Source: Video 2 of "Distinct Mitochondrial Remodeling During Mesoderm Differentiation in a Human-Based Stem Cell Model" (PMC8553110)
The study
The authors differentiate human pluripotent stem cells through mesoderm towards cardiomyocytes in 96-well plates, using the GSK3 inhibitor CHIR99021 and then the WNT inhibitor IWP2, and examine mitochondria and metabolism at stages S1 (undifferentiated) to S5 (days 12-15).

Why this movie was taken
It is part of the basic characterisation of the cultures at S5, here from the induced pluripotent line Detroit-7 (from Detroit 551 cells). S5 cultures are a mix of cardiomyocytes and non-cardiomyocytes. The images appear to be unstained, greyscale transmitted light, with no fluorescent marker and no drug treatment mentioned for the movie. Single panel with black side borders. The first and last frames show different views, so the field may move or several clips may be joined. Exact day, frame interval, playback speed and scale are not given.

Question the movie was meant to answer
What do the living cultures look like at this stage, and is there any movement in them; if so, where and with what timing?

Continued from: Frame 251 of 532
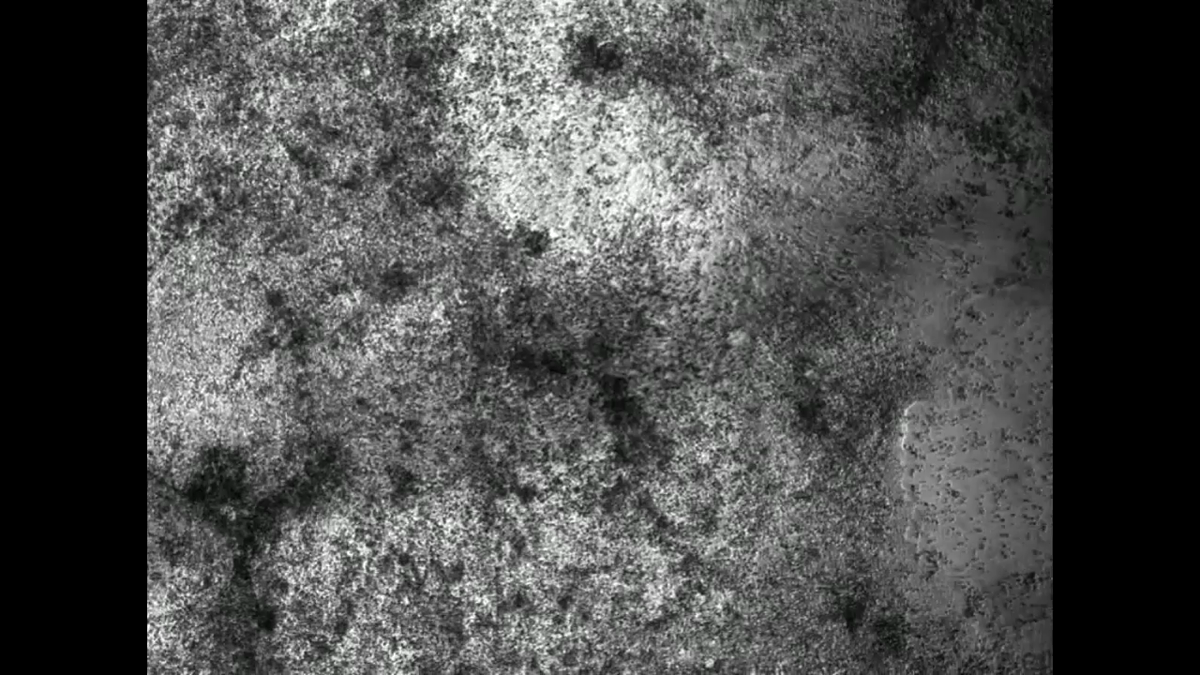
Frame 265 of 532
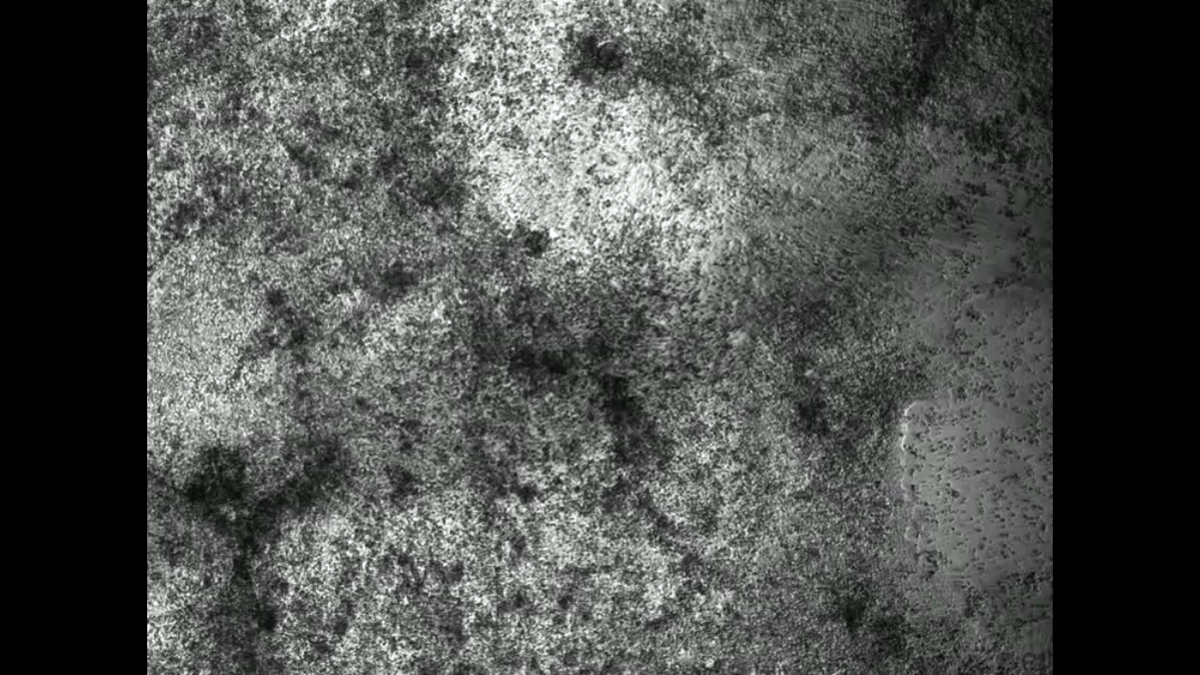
The newly viewed sheet is beating too. Within this stretch a contraction passes across it: the tissue between the branched ridge and the central dense ridge is drawn together at the start, the tissue between the central ridge and the sparse area about four frames later, and tissue farther along the sparse side around frame 262. The shifts are small, at most about 0.15% of the width of the view. The bodies on the sparse area hardly move, so the whole plate is not rocking.

The pale, bright part of the sheet also stays almost still while its neighbours move. It may lie outside the contractile tissue, or hold mostly non-cardiomyocytes that are firmly anchored. The ridges do not act as obvious centres: the tissue is drawn together beside and between them. One passage of contraction does not give a rhythm, but its stepwise order across the sheet resembles excitation handed from cell to cell.

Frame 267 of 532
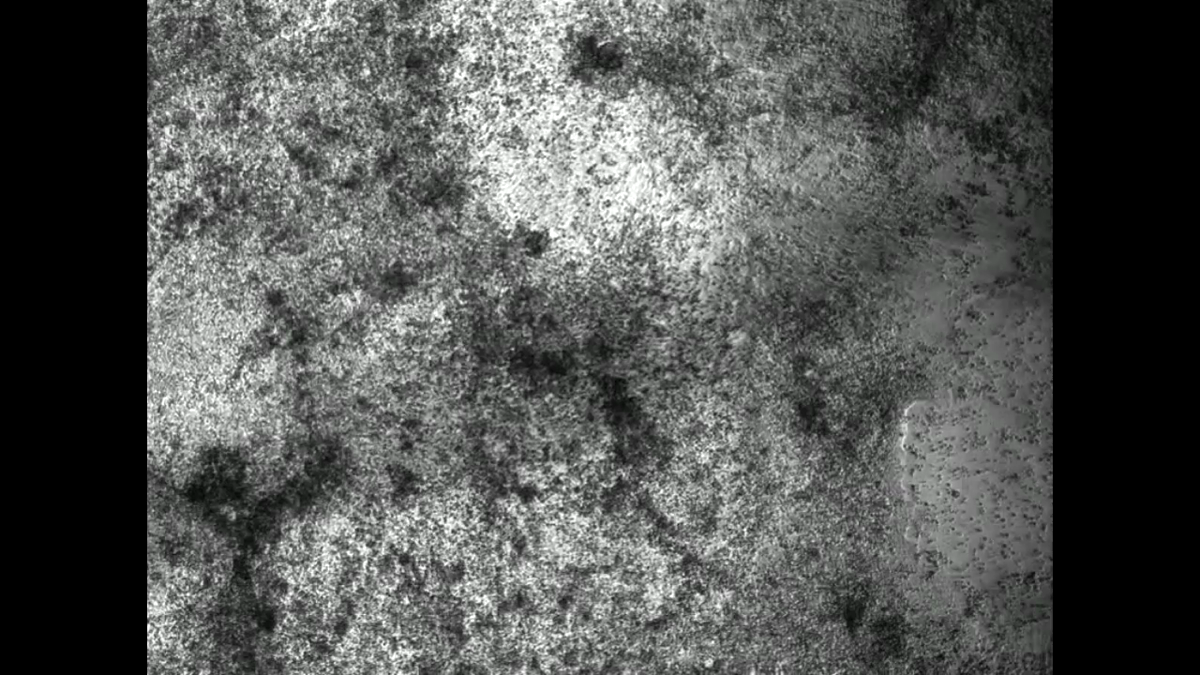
A new contraction is drawing in the tissue around the central dense ridge. Tissue on the branched-ridge side moves toward the central ridge by a little over 0.1% of the width of the view, while tissue between the central ridge and the sparse area moves back toward it by about half as much. The bodies on the sparse area stay in place. Part of this is probably recoil, because the preceding contraction had pulled the sheet toward other places and its release adds to the new pull.

The image brightens and its grain sharpens over the whole field at the same step, which is exposure rather than cells thickening; the opposed movement is separate from it. The shortening starts again where the previous wave was first seen, about 16 frames earlier, which hints at a repeating source on that side, though one repeat is not yet a rhythm.

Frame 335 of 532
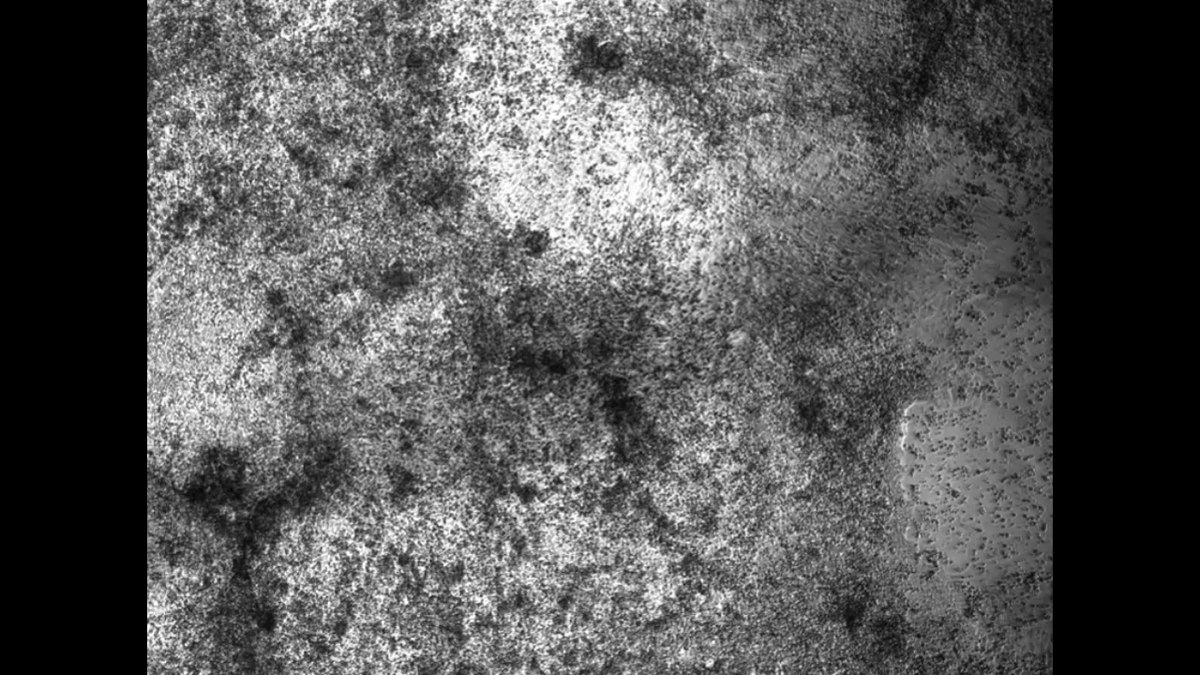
The second sheet beats steadily. The tissue between the branched and central ridges shortens near frames 267, 283, 300 and 315 and is drawing in again at the end, a repeat of about 16 to 17 frames. That would be roughly 100 beats a minute at 25 to 30 frames per second. Each time the tissue between the central ridge and the sparse area follows several frames later, at about 271, 290, 309 and 324, and the far part along the sparse side comes after that. The sparse substrate and the pale bright part of the sheet stay nearly fixed.

Each patch returns to its place between pulls, as expected when calcium is pumped back and sarcomeres relax, so comparing moments one or more whole beats apart makes the sheet look motionless. The movements reach only about 0.2% of the width of the view, smaller than in the first sheet. Fewer contractile cells, weaker ones or firmer anchorage could each account for that. The almost equal pace of the two sheets may reflect a similar maturity and temperature rather than any link between them.

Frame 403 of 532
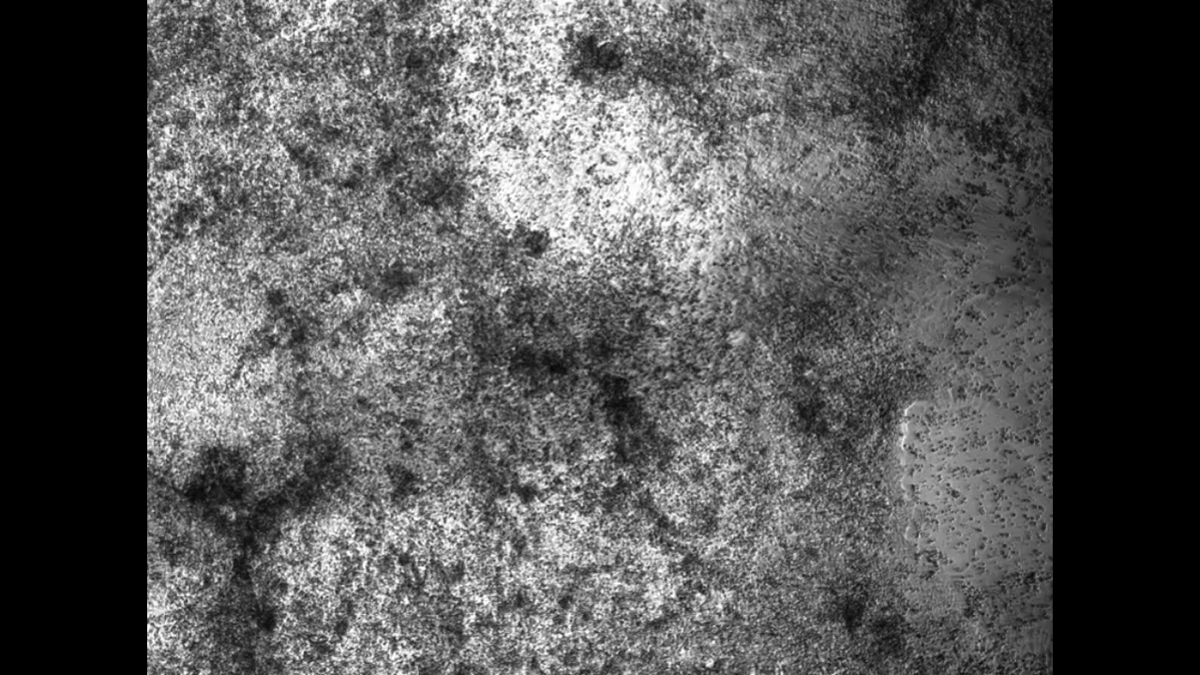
The second sheet goes on beating without a pause. The tissue between the ridges draws together near frames 336, 349, 365, 382 and 399, and the wave then moves past the central ridge toward the sparse side, reaching its far part around frames 345, 361, 377 and 395. The order holds from beat to beat, so one source or route of excitation probably drives the view throughout.

The contraction needs most of a beat interval to cross, so when one part shortens another is already relaxing and the sheet never tightens as a whole. This spreads the force out and helps explain why no single strong twitch stands out. Slow spread is plausible where immature cardiomyocytes are separated by other cells and have few gap junctions; an excitation that circles and re-enters tissue could also keep a steady order and pace. Nothing in the movie reports voltage or calcium, so these remain guesses.

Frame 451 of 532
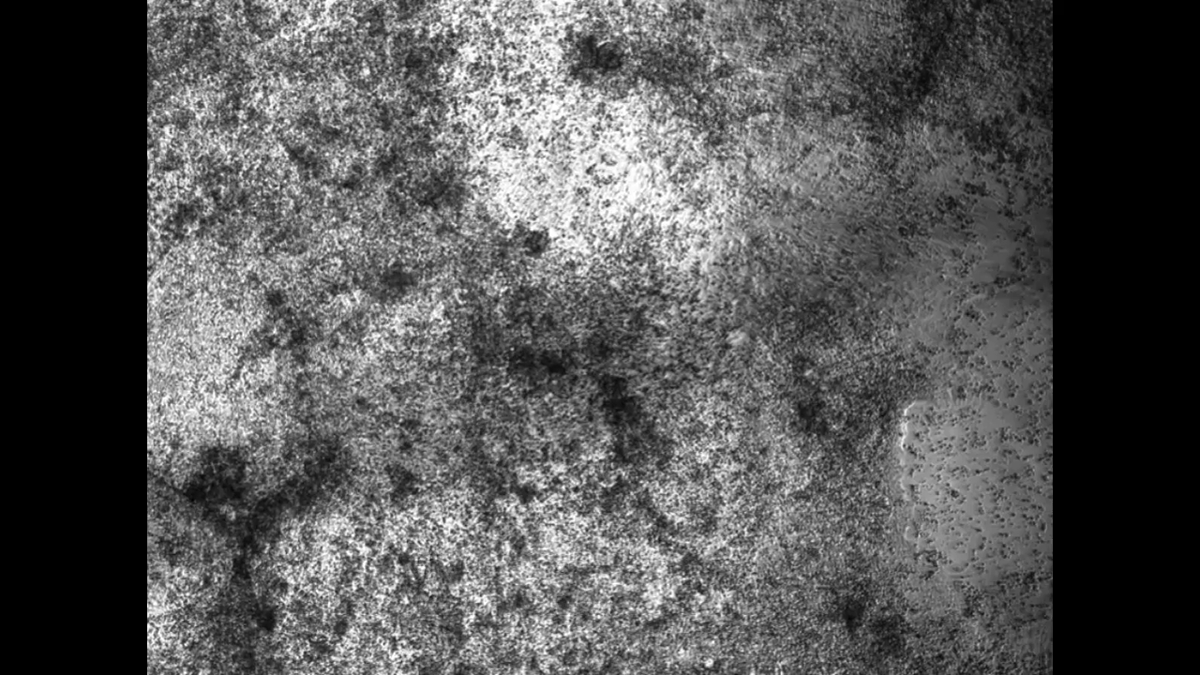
Three more contractions pass through the second sheet before the view changes. The tissue between the ridges shortens near frames 414 and 433 and again at the end, near 449; the tissue between the central ridge and the sparse area follows near 421 and 438, and the far sparse side near 429 and 445. The arms of the central ridge are shifted slightly by each wave and return, while the pale bright region and the sparse area remain nearly still.

The rhythm therefore persists for as long as this field is shown, about a dozen beats in all, with no sign of slowing or of a missed beat that the coarse sampling would reveal. Steady automatic firing and repeated calcium release are the simplest explanation. The small displacement does not measure force: cells crowded together on stiff plastic can build tension while shortening very little. Nor does stillness of the pale region show it is electrically silent, since calcium can cycle with little visible shortening.

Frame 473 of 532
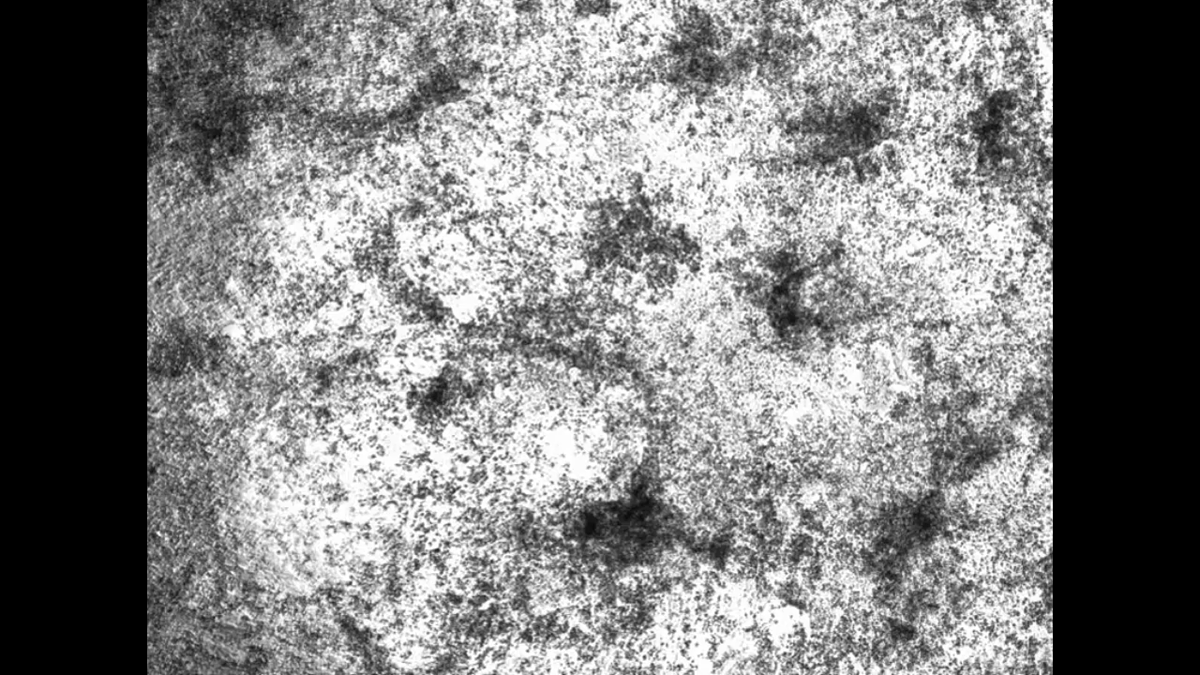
The second sheet, still beating when last seen, leaves view, and the recording crosses the plastic between wells to a third stretch of culture. Every cell and the plastic shift together, so this is stage travel, not tissue movement. On the way out, the sparse area proves to lie between the sheet and the well's rim, with a thin strand, probably of cells or matrix, in the shaded band beyond. Cells may have detached or retracted there, perhaps disturbed by medium changes, though they may never have filled it.

The plastic structure between two curved walls makes a neighbouring well much the likelier reading, and favours that for the earlier crossing too. The new sheet is nearly confluent, with scattered, compact condensations rather than one long branched ridge, so cells probably gathered differently here. Any cardiomyocytes in it would pace independently of those seen before. While the view is still travelling, shortening cannot be judged.

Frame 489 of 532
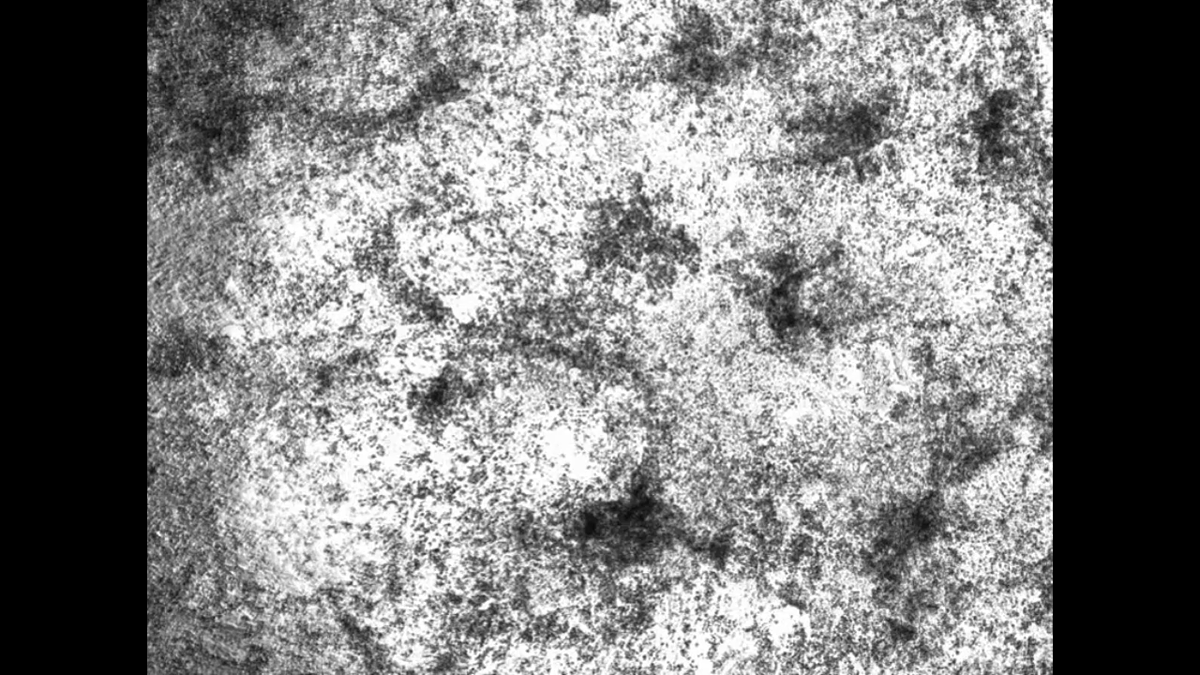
The third sheet is contracting as well, although not at the C-shaped condensation. In the first new picture after the view settles, the tissue between the star-shaped dense cluster and its neighbouring paler layer relaxes outward while tissue farther beyond that cluster, and the smoother region on the far side of the C-shaped condensation, is pulled toward the far margin. By frame 485 the tissue near the star-shaped cluster has drawn together again. The shifts reach about 0.2% of the width of the view. The C-shaped condensation and the dense cluster closest to it hardly move.

Movement in opposite directions on the two sides of nearly fixed landmarks cannot come from the plate. It fits cardiomyocytes in the paler tissue shortening one region after another, with the compact condensations being non-contractile, firmly attached, or simply off the path. The bright exposure washes out many cells, and only three camera pictures are shown, so about one beat is covered and its rhythm is not yet clear.

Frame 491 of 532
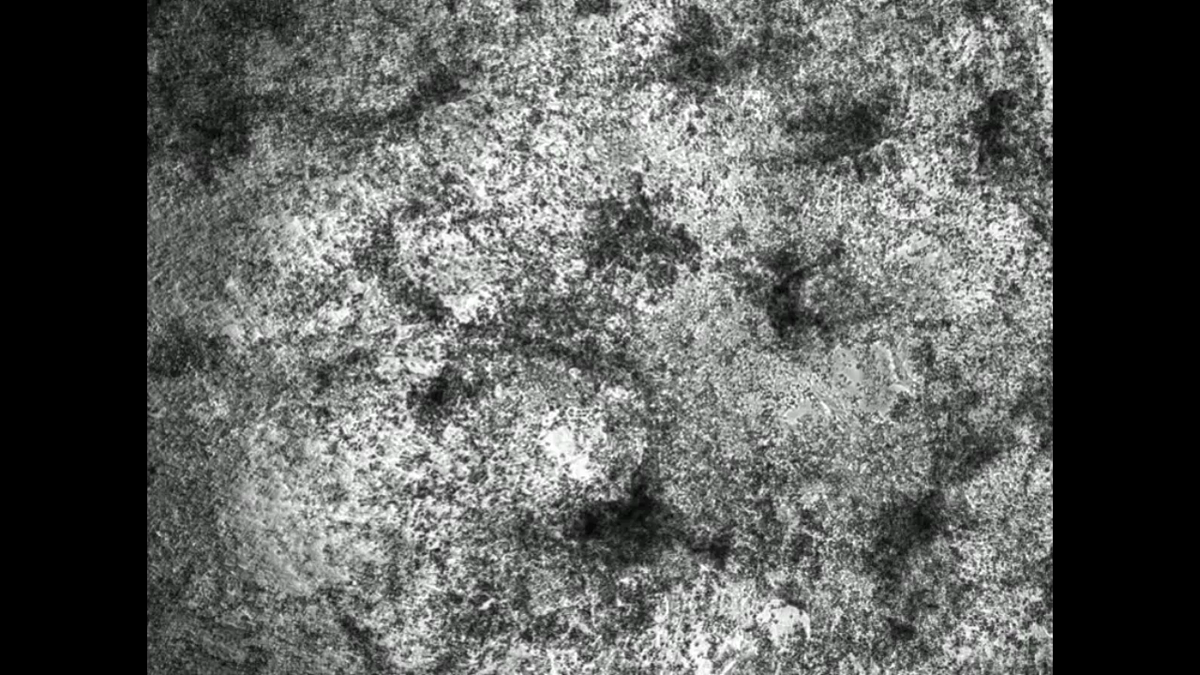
The third sheet moves on through its beat in the single step between these frames. The tissue next to the star-shaped dense cluster shifts toward the far margin by up to about 0.2% of the width of the view, as the contraction that had just drawn in that region passes to the tissue beyond it. The C-shaped condensation barely moves. The whole field darkens in the same step, but an exposure or lamp change would alter brightness everywhere and could not displace one region against another.

The lower exposure also reveals tissue structure that was washed out before. Beyond the C-shaped condensation, smooth pale patches with sharp edges and a few small dark bodies interrupt the granular cell layer, and a similar patch lies near the sheet's lower part. They are probably small gaps, or places covered by very thin, spread cells, so the sheet may be less continuous than it first appeared. Real gaps could interrupt gap-junction coupling locally and force excitation to travel around them, which would slow and bend a contraction wave.

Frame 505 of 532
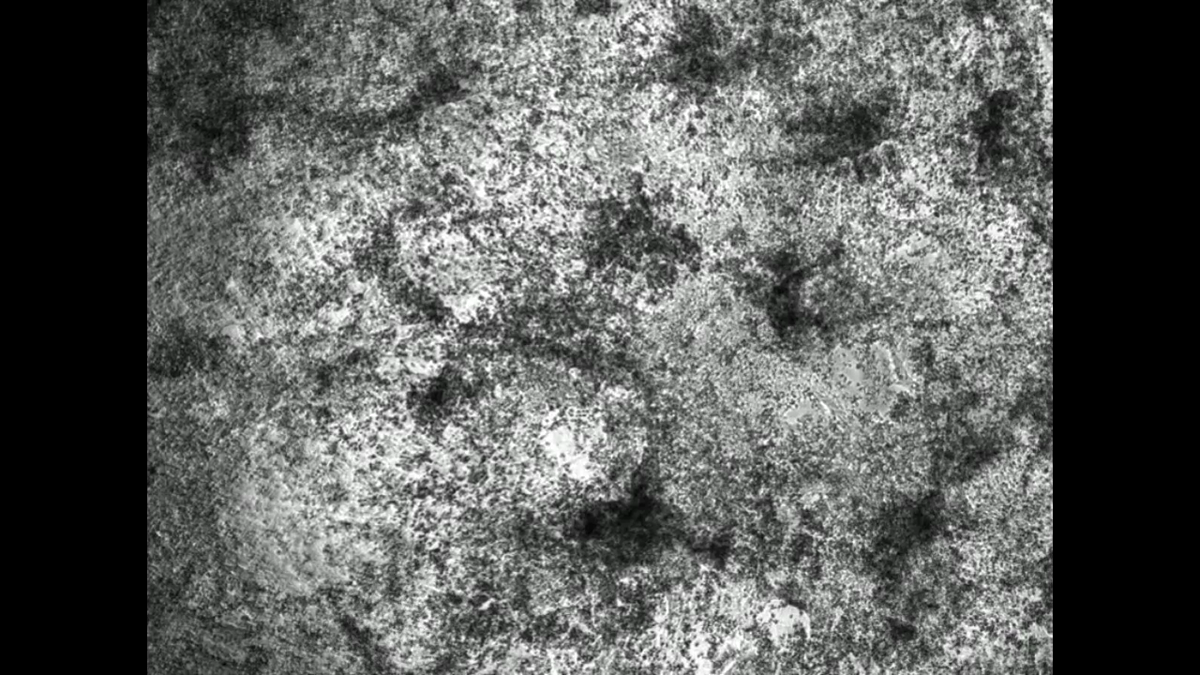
A further contraction crosses the third sheet. Tissue beside the largest dense cluster draws together near frame 496, and the region next to the star-shaped cluster follows near frame 502. That region moves more than any other part of this sheet, by up to nearly 0.3% of the width of the view over a beat. By this frame it is still drawn in, and the tissue farther beyond it is being stretched toward it.

The C-shaped condensation and the sharp-edged pale patches beside it keep their shapes. They show that the plate is steady and that little force reaches them, so these cells are probably not contracting strongly, or adhere too firmly to be pulled. The region by the star-shaped cluster had also been drawn in around frame 485, about 16 frames earlier, so the third sheet too seems to repeat its beat at about the same pace as the others.

